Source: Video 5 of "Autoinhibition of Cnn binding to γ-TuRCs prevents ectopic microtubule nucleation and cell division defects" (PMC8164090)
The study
The authors work on Drosophila Centrosomin (Cnn), a protein that tethers γ-tubulin ring complexes, which nucleate microtubules, through its N-terminal CM1 domain. They compare Cnn isoforms and modified versions, asking how binding to these complexes is regulated and whether that regulation matters in cells.

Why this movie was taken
A living, unfertilized Drosophila egg was injected with mRNA encoding GFP-Cnn-T-N, a GFP-tagged N-terminal fragment of the testes-specific isoform Cnn-T. Injected eggs were left 1.5-2 h before imaging so the mRNA could be translated. The egg also expresses Jupiter-mCherry, a microtubule-binding protein used as a microtubule marker. Control eggs (not shown here) were injected with RNase-free water. Three panels show the same field: left, GFP-Cnn-T-N (green); centre, Jupiter-mCherry (magenta); right, merge. The printed clock runs from 0 to 190 s. Imaging was at room temperature (about 20°C). No scale bar is shown, and the exact frame interval is not stated.

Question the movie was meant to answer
How are the GFP fragment and the microtubule marker distributed in the egg's cytosol, and what, if anything, changes over time?

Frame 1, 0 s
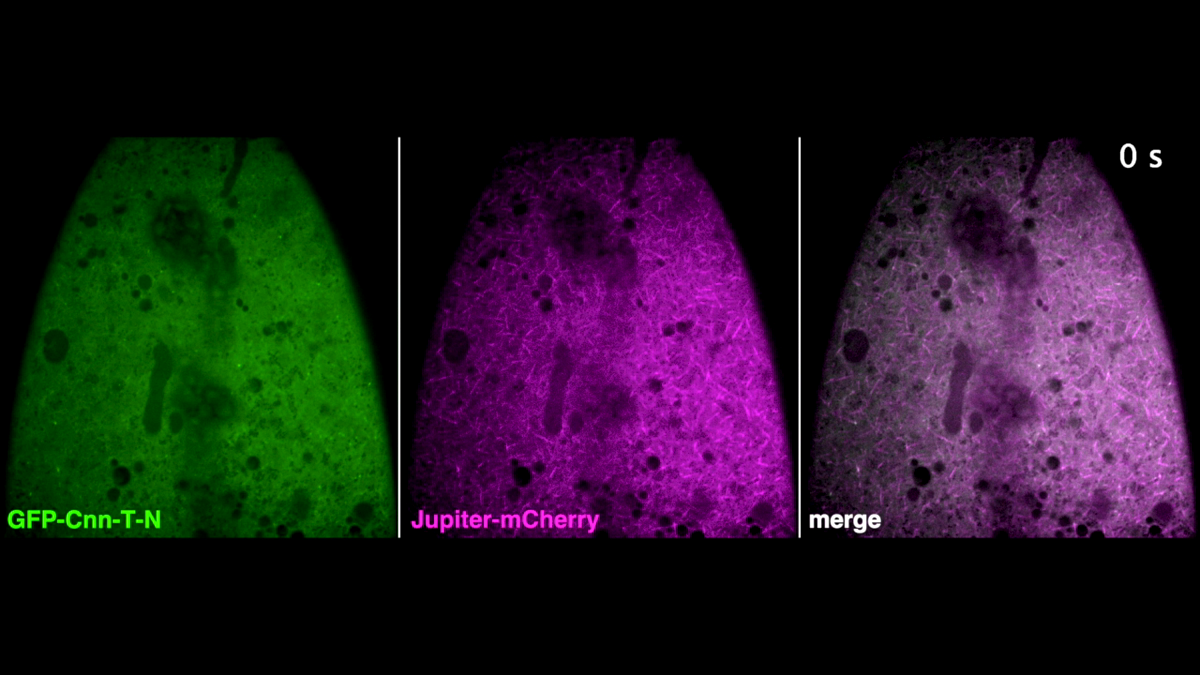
An unfertilized Drosophila egg is one large cell stocked with maternal tubulin and γ-tubulin ring complexes (γ-TuRCs), the templates on which microtubules start. It normally lacks centrosomes because the sperm supplies the centrioles, so it is a good place to ask whether a Cnn fragment can trigger nucleation away from them. Cnn's CM1 domain binds γ-TuRCs. In the centrosomal isoform an extreme N-terminal stretch blocks that binding in the cytosol [PMC10497398]. The injected mRNA makes the egg produce the N-terminal fragment of the testis isoform, and the test is whether this fragment engages γ-TuRCs freely.

By the start of imaging, GFP-Cnn-T-N fills the cytosol, with a few tiny brighter specks. Jupiter-mCherry reveals many short microtubules or small bundles, pointing in varied directions, with no obvious aster or spindle. The GFP signal is mostly diffuse but faintly raised along the filaments, by about 11% over the adjacent cytosol against about 31% for Jupiter. A little fragment may sit on microtubules, or on γ-TuRCs bound to them, but leakage of the Jupiter signal into the GFP image is not excluded. Both proteins are reduced in rounded and elongated inclusions, probably yolk and lipid.

Dispersed nucleation by fragment-bound γ-TuRCs would explain this array, but one frame cannot separate new nucleation from stabilized microtubules, and the water-injected control is not shown here.

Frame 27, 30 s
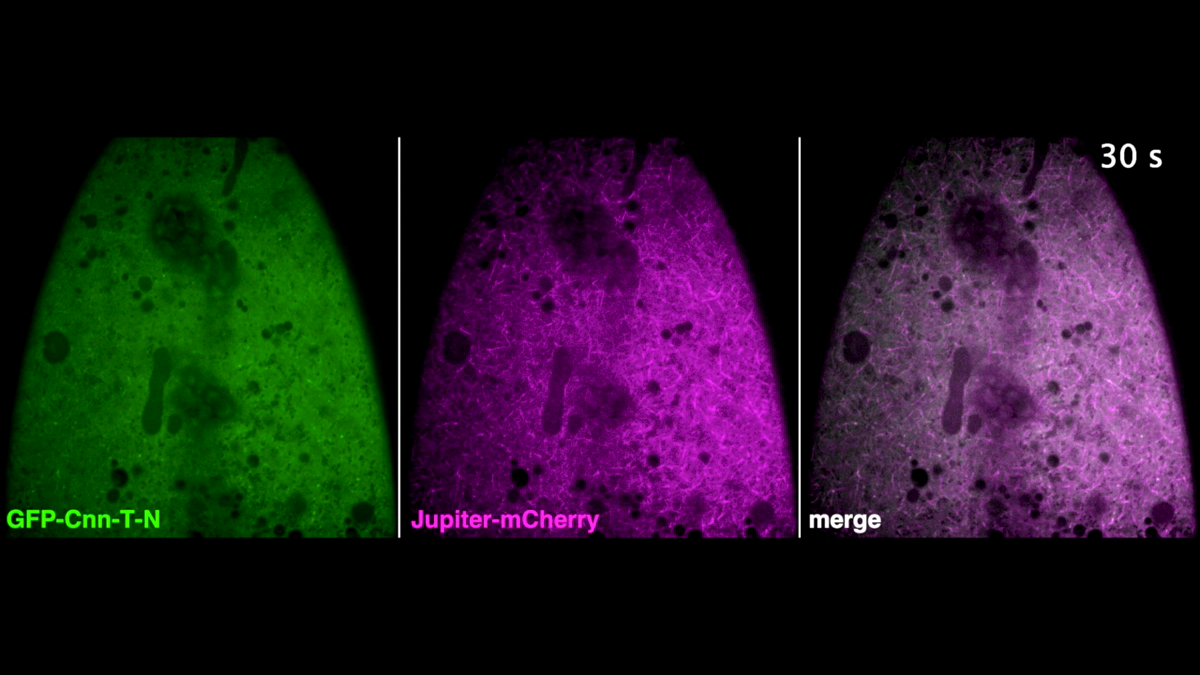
The egg keeps a dense, dispersed microtubule array while its individual members keep changing. Over these 30 s, many Jupiter-mCherry filaments appear, vanish or change course between views 10 s apart, though roughly half of the distinct ones can still be found in the next view. One filament beside the end of the elongated inclusion farther from the egg tip is present at 0, 10 and 20 s and gone at 30 s. The number, length and contrast of filaments stay about the same. Most inclusions shift much less than a filament length between views, so bulk streaming cannot explain the turnover.

The likely basis is dynamic instability, with growth and shrinkage roughly balanced, plus sliding or bending by motors. Filaments crossing the focal plane could mimic some of it. Such turnover argues against a largely static, stabilized array and fits continuing nucleation, though regrowth of existing microtubules could also sustain it.

GFP-Cnn-T-N stays mostly diffuse, with the same faint rise along filaments, and builds no large scaffold or aster. Any γ-TuRC activation is therefore probably dispersed, but γ-TuRCs are not labelled. The elongated inclusion has begun to shorten, by about 4%.

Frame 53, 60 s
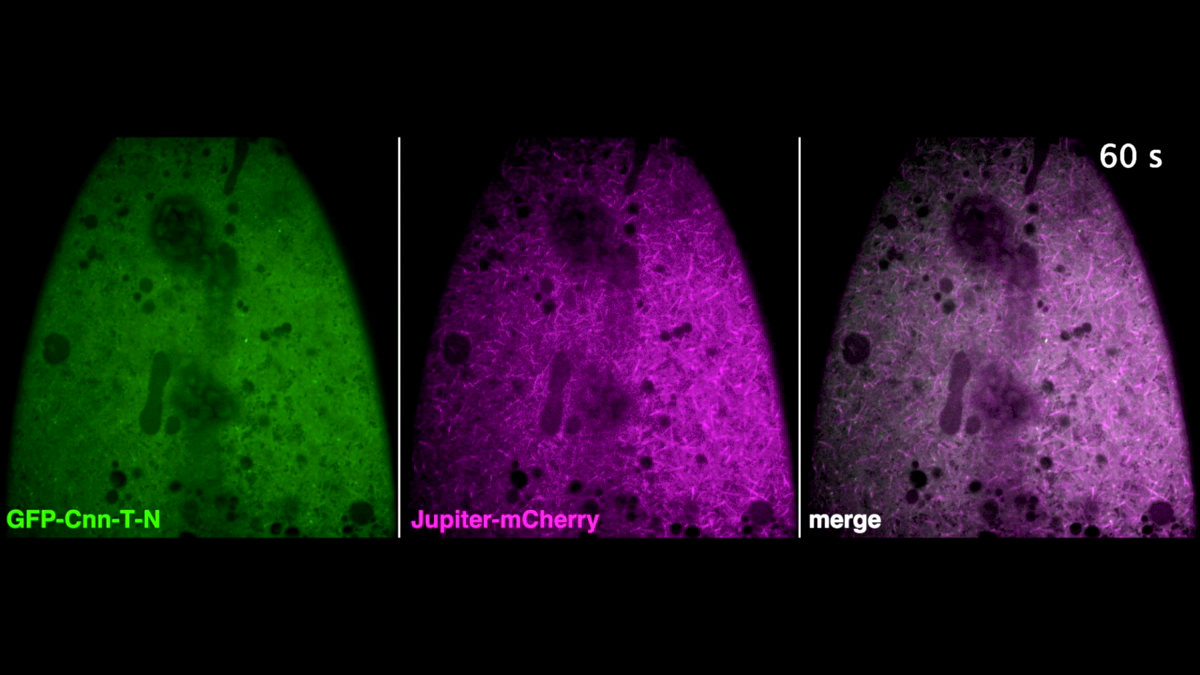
The egg's microtubules keep turning over without a detectable change in the array as a whole. From 30 to 60 s, individual Jupiter-mCherry filaments again come and go, but their typical length and number barely change, total signal stays within 1%, and no focus organizes them into an aster. Growth and new nucleation therefore seem to balance loss on this time scale, with no sign that the egg is moving toward longer or more bundled microtubules.

The cytoplasm itself is moving slowly. Some round inclusions near the middle of the egg drift by up to about half their own diameter toward the weaker-labelled side, while others hardly move. The elongated inclusion retracts from its end nearest the egg tip and is now about 9% shorter than at the start. A fluid body rounding up, or gentle local flow, could do this. These movements are small between 10-s views, so they cannot account for most filament replacement.

GFP-Cnn-T-N keeps its diffuse pool and faint rise along filaments. A bright speck is now distinct beside a short chain of inclusions, where only a weak signal could be seen before. It may be a small cluster of fragment that formed there or moved into the focal plane, and no filaments radiate from it.

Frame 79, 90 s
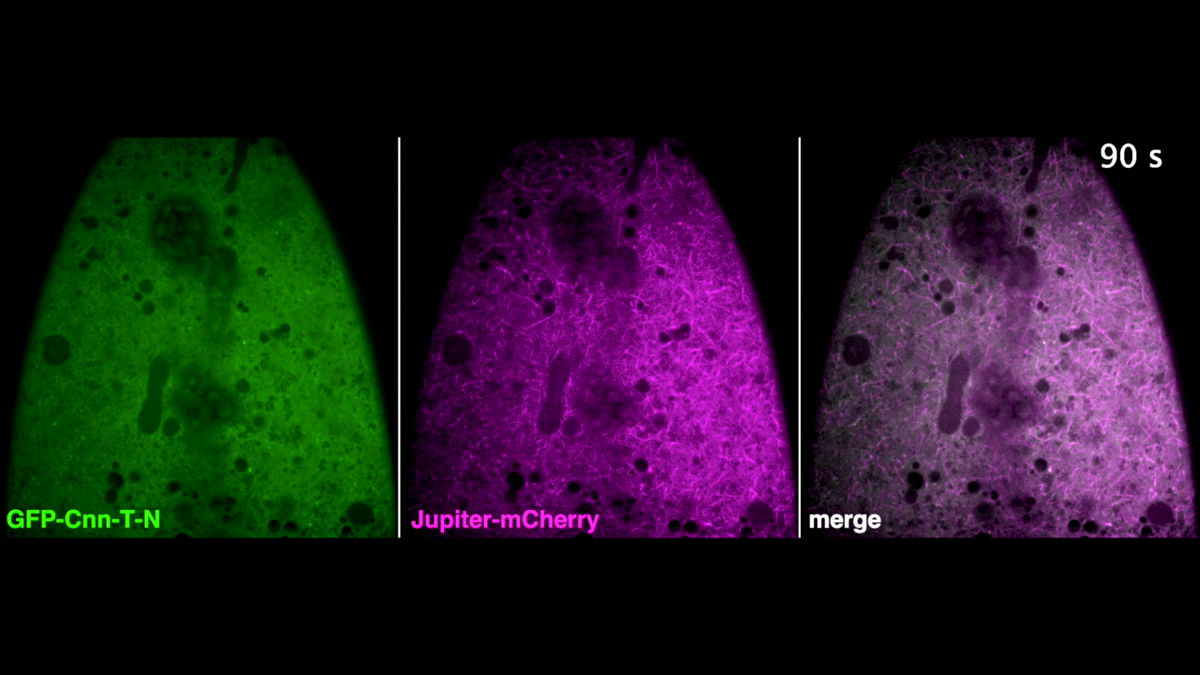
The egg keeps its dense, dispersed microtubules turning over, without organizing them into an aster or clearly gaining or losing polymer overall. About half of the distinct Jupiter-mCherry filaments can still be found in the next 10-s view, sometimes shifted or bent, while the rest are replaced. The array at 90 s resembles that at 60 s in filament length and density, so the population is in a steady state even though its members change.

Continued nucleation balancing catastrophe would sustain such an array. Bending probably reflects motor forces or growth against crowded cytoplasm, though filaments leaving the focal plane add to the apparent turnover. Inclusions near the middle of the egg keep drifting slowly toward the weaker-labelled side, and the elongated inclusion continues to shorten, now by about 16% of its starting length.

GFP-Cnn-T-N remains mostly diffuse. The speck beside the short chain of inclusions persists through the interval, yet no filaments radiate from it, so this small cluster is not acting as a visible organizing center. If the fragment promotes nucleation, it probably does so from the dispersed pool.

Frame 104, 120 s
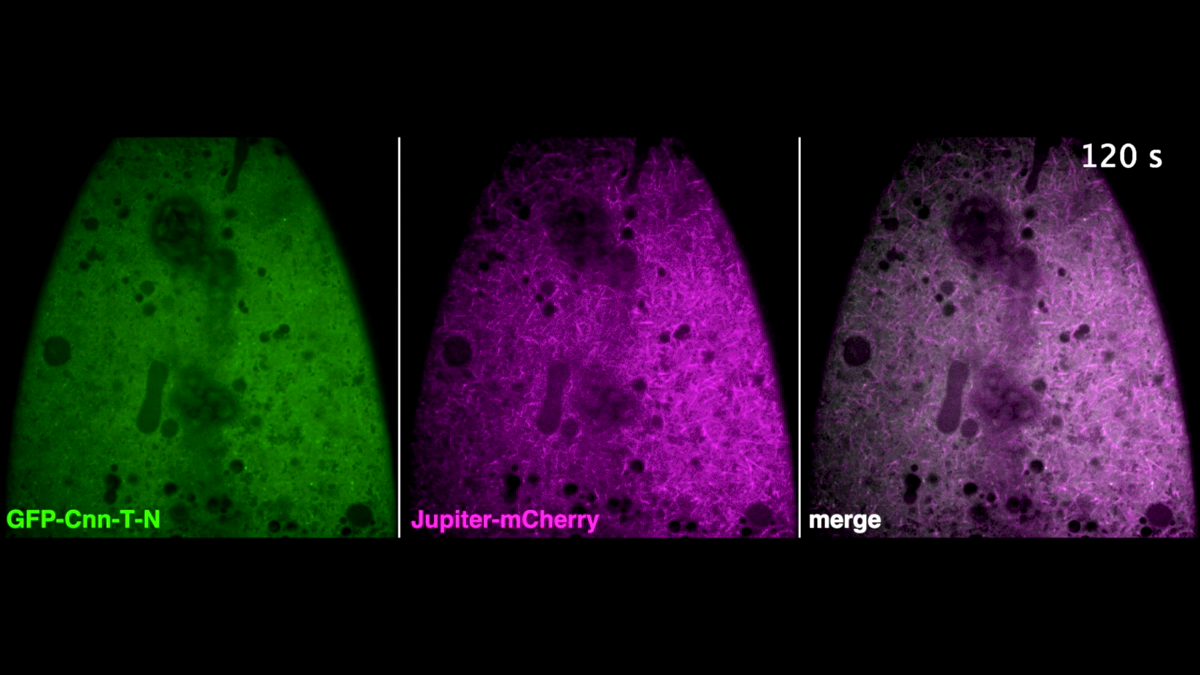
The egg keeps replacing its microtubules while the array as a whole stays dense and dispersed. Near the round inclusions in the more strongly labelled half, a straight Jupiter-mCherry filament stands out at 100 s and is gone by 110 s. Above the chain of inclusions, a short filament seen at 110 s is longer at 120 s. Loss and growth therefore go on side by side in the same cytoplasm, and neither half shows a lasting change in how many filaments are distinct or how long they are.

This mixture is what dynamic instability predicts, because each plus end switches between growth and shrinkage on its own. A filament tilting into or out of focus would look the same in any single case. Losses without visible thinning of the array imply replacement, by new nucleation or regrowth. The elongated inclusion, about 22% shorter than at the start, keeps shortening.

GFP-Cnn-T-N remains mostly diffuse. The speck beside the chain has faded since 90 s but is still there, and no aster forms around it. The fragment is also about 1.4 times brighter in the half where Jupiter is about twice as strong, so that asymmetry may partly reflect imaging depth or shading by overlying material rather than more nucleation there.

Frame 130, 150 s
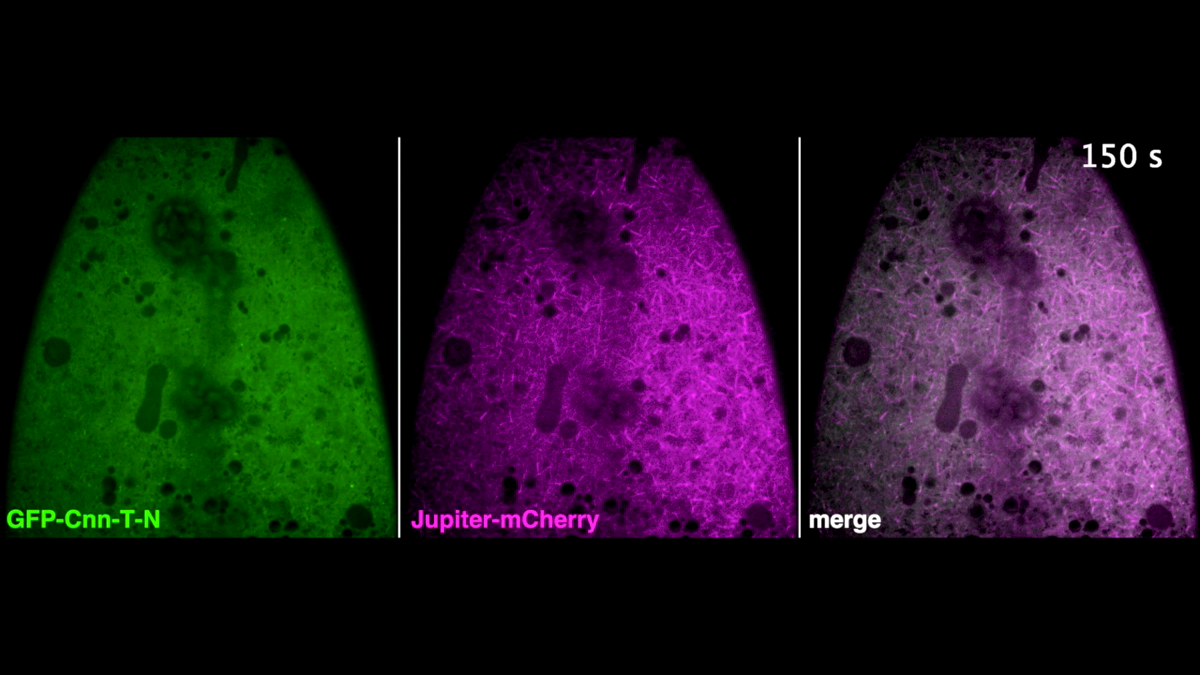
The egg's microtubules continue to turn over at a steady density. The horizontal Jupiter-mCherry filament above the chain of inclusions, which had been lengthening at 120 s, is gone by 130 s while its surroundings stay in place. Elsewhere new filaments appear, including several fine, nearly straight ones near the cortex beside the large dark mass at 150 s. Filament length and number vary by only a few percent across the interval, so the array is being renewed rather than built up or taken down.

Growth over about 10 s followed by complete loss within the next 10 s fits polymerization ending in catastrophe, although a filament tilting out of focus would look the same. Regrowth or new nucleation must make up for such losses, with motors probably bending some filaments. Inclusions that had been drifting across the middle of the egg now slow down, so flow contributes even less to the turnover, while the elongated inclusion goes on shortening, to about 27% below its starting length.

GFP-Cnn-T-N remains mostly diffuse. The faint speck beside the chain of inclusions stays in about the same place through 150 s, and no aster forms around it, so it still shows no organizing activity.

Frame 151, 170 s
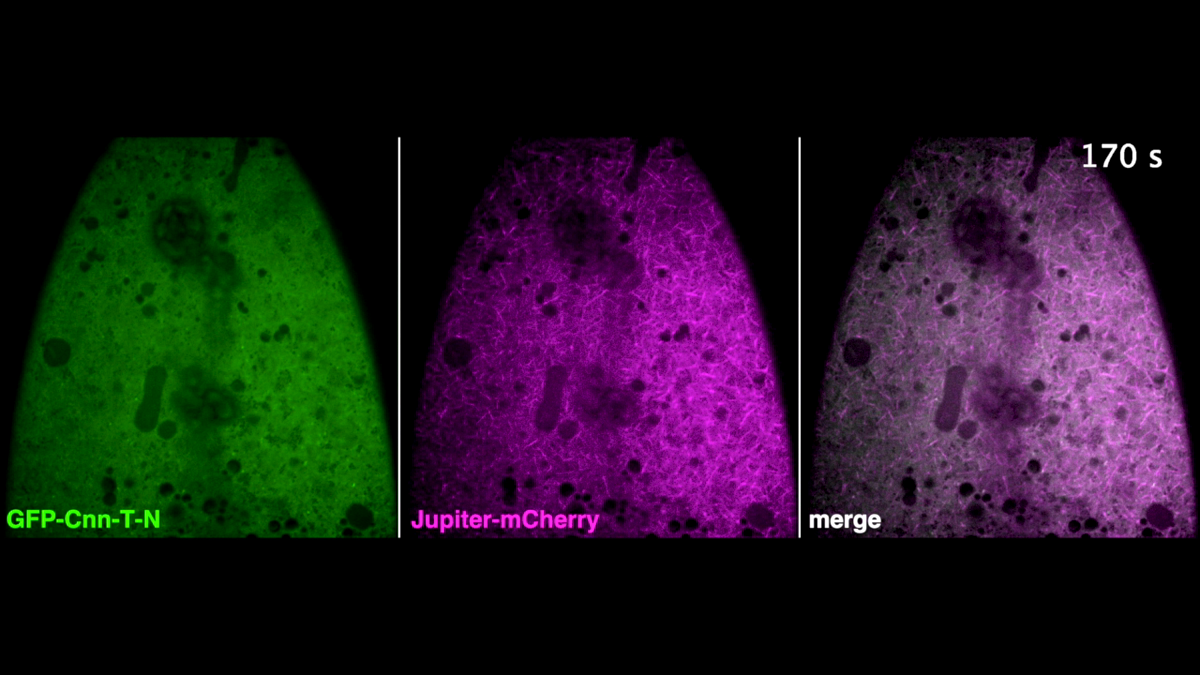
The egg's microtubules keep turning over within a dense, unfocused array, but their lifetimes differ. A curved Jupiter-mCherry filament or small bundle lies between the clustered round inclusions on the weaker-labelled side at 160 s and is still there, little changed, at 170 s. Near the cortex beside the large dark mass, by contrast, most of the filaments seen at 150 s have been replaced by others in new positions. The neighbouring inclusions barely move, so the filaments are not simply being carried in by flow.

A spread of lifetimes is expected if plus ends switch to shrinkage at random, and a microtubule pressed between inclusions or gathered into a bundle may be held or stabilized there. Because loss and appearance balance, the array again shows no lasting gain or loss, which fits a steady state with nucleation or regrowth offsetting catastrophe. A filament leaving the focal plane would also be counted as lost.

GFP-Cnn-T-N remains mostly diffuse and shows no new accumulation where filaments appear. The speck near the chain of inclusions is faint, and no aster forms around it. The elongated inclusion is now about a third shorter than at the start.

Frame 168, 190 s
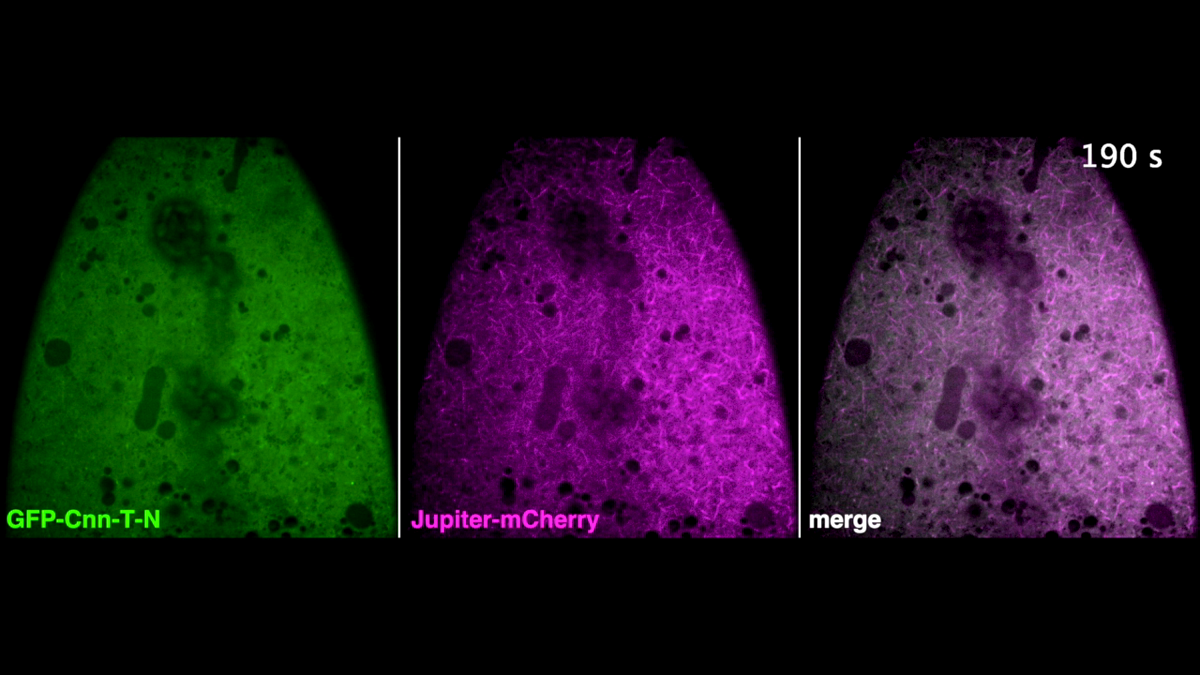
The egg ends the movie with its microtubules still turning over in a dense, dispersed array. Near the cortex beside the large dark mass, several of the short Jupiter-mCherry filaments of 170 s have been replaced by 190 s, some by bent or branching-looking ones. A filament also appears beside the clustered round inclusions on the weaker side between 180 and 190 s, although those inclusions hardly move. Growth and motor-driven bending probably both contribute, but some filaments may have entered the focal plane.

GFP-Cnn-T-N remains mostly diffuse, with a few tiny specks, a faint rise along filaments, and no scaffold or aster. Across 190 s, about half of the distinct filaments remained detectable after 10 s and about a third after 20 s, yet the array persisted, so the egg must keep nucleating or regrowing microtubules. A plausible explanation is that soluble fragment, with its CM1 domain free to bind, activates γ-TuRCs throughout the cytosol. Attributing the array to the fragment still requires the water-injected control.

The clearest directional change over the movie is not in the microtubules: the elongated inclusion has shortened by about 34% while thickening slightly, and a large oval inclusion near the cortex has become nearly round. Both look like fluid bodies relaxing toward a sphere.

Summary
The unfertilized egg keeps a dense array of short, dynamic microtubules without visibly gathering them around a centre. At 0 s, after translation of the injected mRNA, GFP-Cnn-T-N already fills the cytosol and Jupiter-mCherry marks filaments in many orientations. Over 190 s, individual filaments appear, lengthen, bend and vanish. About half of the distinct ones remain detectable after 10 s and about a third after 20 s, while neighbouring inclusions move much less. Filament length and number show no repeated swings beyond a few percent or so, and total Jupiter signal falls by only about 1%, so no lasting gain or loss of polymer is evident. Meanwhile the elongated inclusion steadily shortens by about a third, and some central inclusions drift slowly, mostly before 120 s.

Dynamic instability probably removes filaments while nucleation or regrowth replaces them; motors may bend them. In other work, Cnn's CM1 domain is needed to recruit γ-tubulin complexes, and the centrosomal isoform is autoinhibited from binding them in the cytosol [PMC10497398]. A splice isoform of the mouse homologue CDK5RAP2 induces cytoplasmic nucleation [PMC9508486]. Soluble fragment could therefore promote nucleation throughout the egg. This remains an inference: γ-TuRCs are unlabelled, and the array existed before the first frame.

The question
GFP-Cnn-T-N is mostly diffuse through the cytosol, with a few tiny specks and reduced signal in inclusions. It is also faintly raised along filaments, by about 12% over the adjacent cytosol against about 33% for Jupiter-mCherry, which could be weak association or leakage of the Jupiter signal. Jupiter marks filaments dispersed through the same cytosol, more strongly in one half. What changes is the identity, position and shape of individual filaments; the fragment's distribution and the overall array persist. No speck organizes an aster, unlike the Cnn-T scaffolds in another movie of this study, which carry clear asters.

The movie answers this descriptive question clearly at its resolution. Frames at 0 and 190 s show persistence; successive 10-s views show turnover. It answers only partly whether the fragment causes the array, because water-injected eggs, the onset of assembly and γ-TuRC binding are not shown.

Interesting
1. GFP-Cnn-T-N follows the filaments faintly. The fragment might bind γ-TuRCs sitting on or at the ends of microtubules, or the lattice itself; spectral leakage is the main alternative. Confidence is high that the faint pattern is in the GFP image and low for its cause. Eggs with Jupiter-mCherry but no GFP, a CM1-dead fragment and labelled γ-tubulin could decide.

2. The egg's two halves differ more in Jupiter-mCherry (about twofold) than in GFP-Cnn-T-N (about 1.4-fold). Microtubule density, stability or Jupiter binding could differ, although imaging depth or shading by overlying material may contribute. The difference in signal is clear; its cause is uncertain. Rotated eggs, z-stacks, labelled tubulin and counts of growing plus ends would help.

3. The elongated inclusion shortens steadily, by about 34% over 190 s, while thickening slightly, and a large oval inclusion near the cortex becomes nearly round. Fluid bodies could be rounding up under surface tension after being stretched, perhaps by flow; microtubule forces or tilting could also contribute. Confidence is high for the outline change and low for mechanism. Lipid and yolk labels, 3D imaging and colchicine treatment could distinguish these.

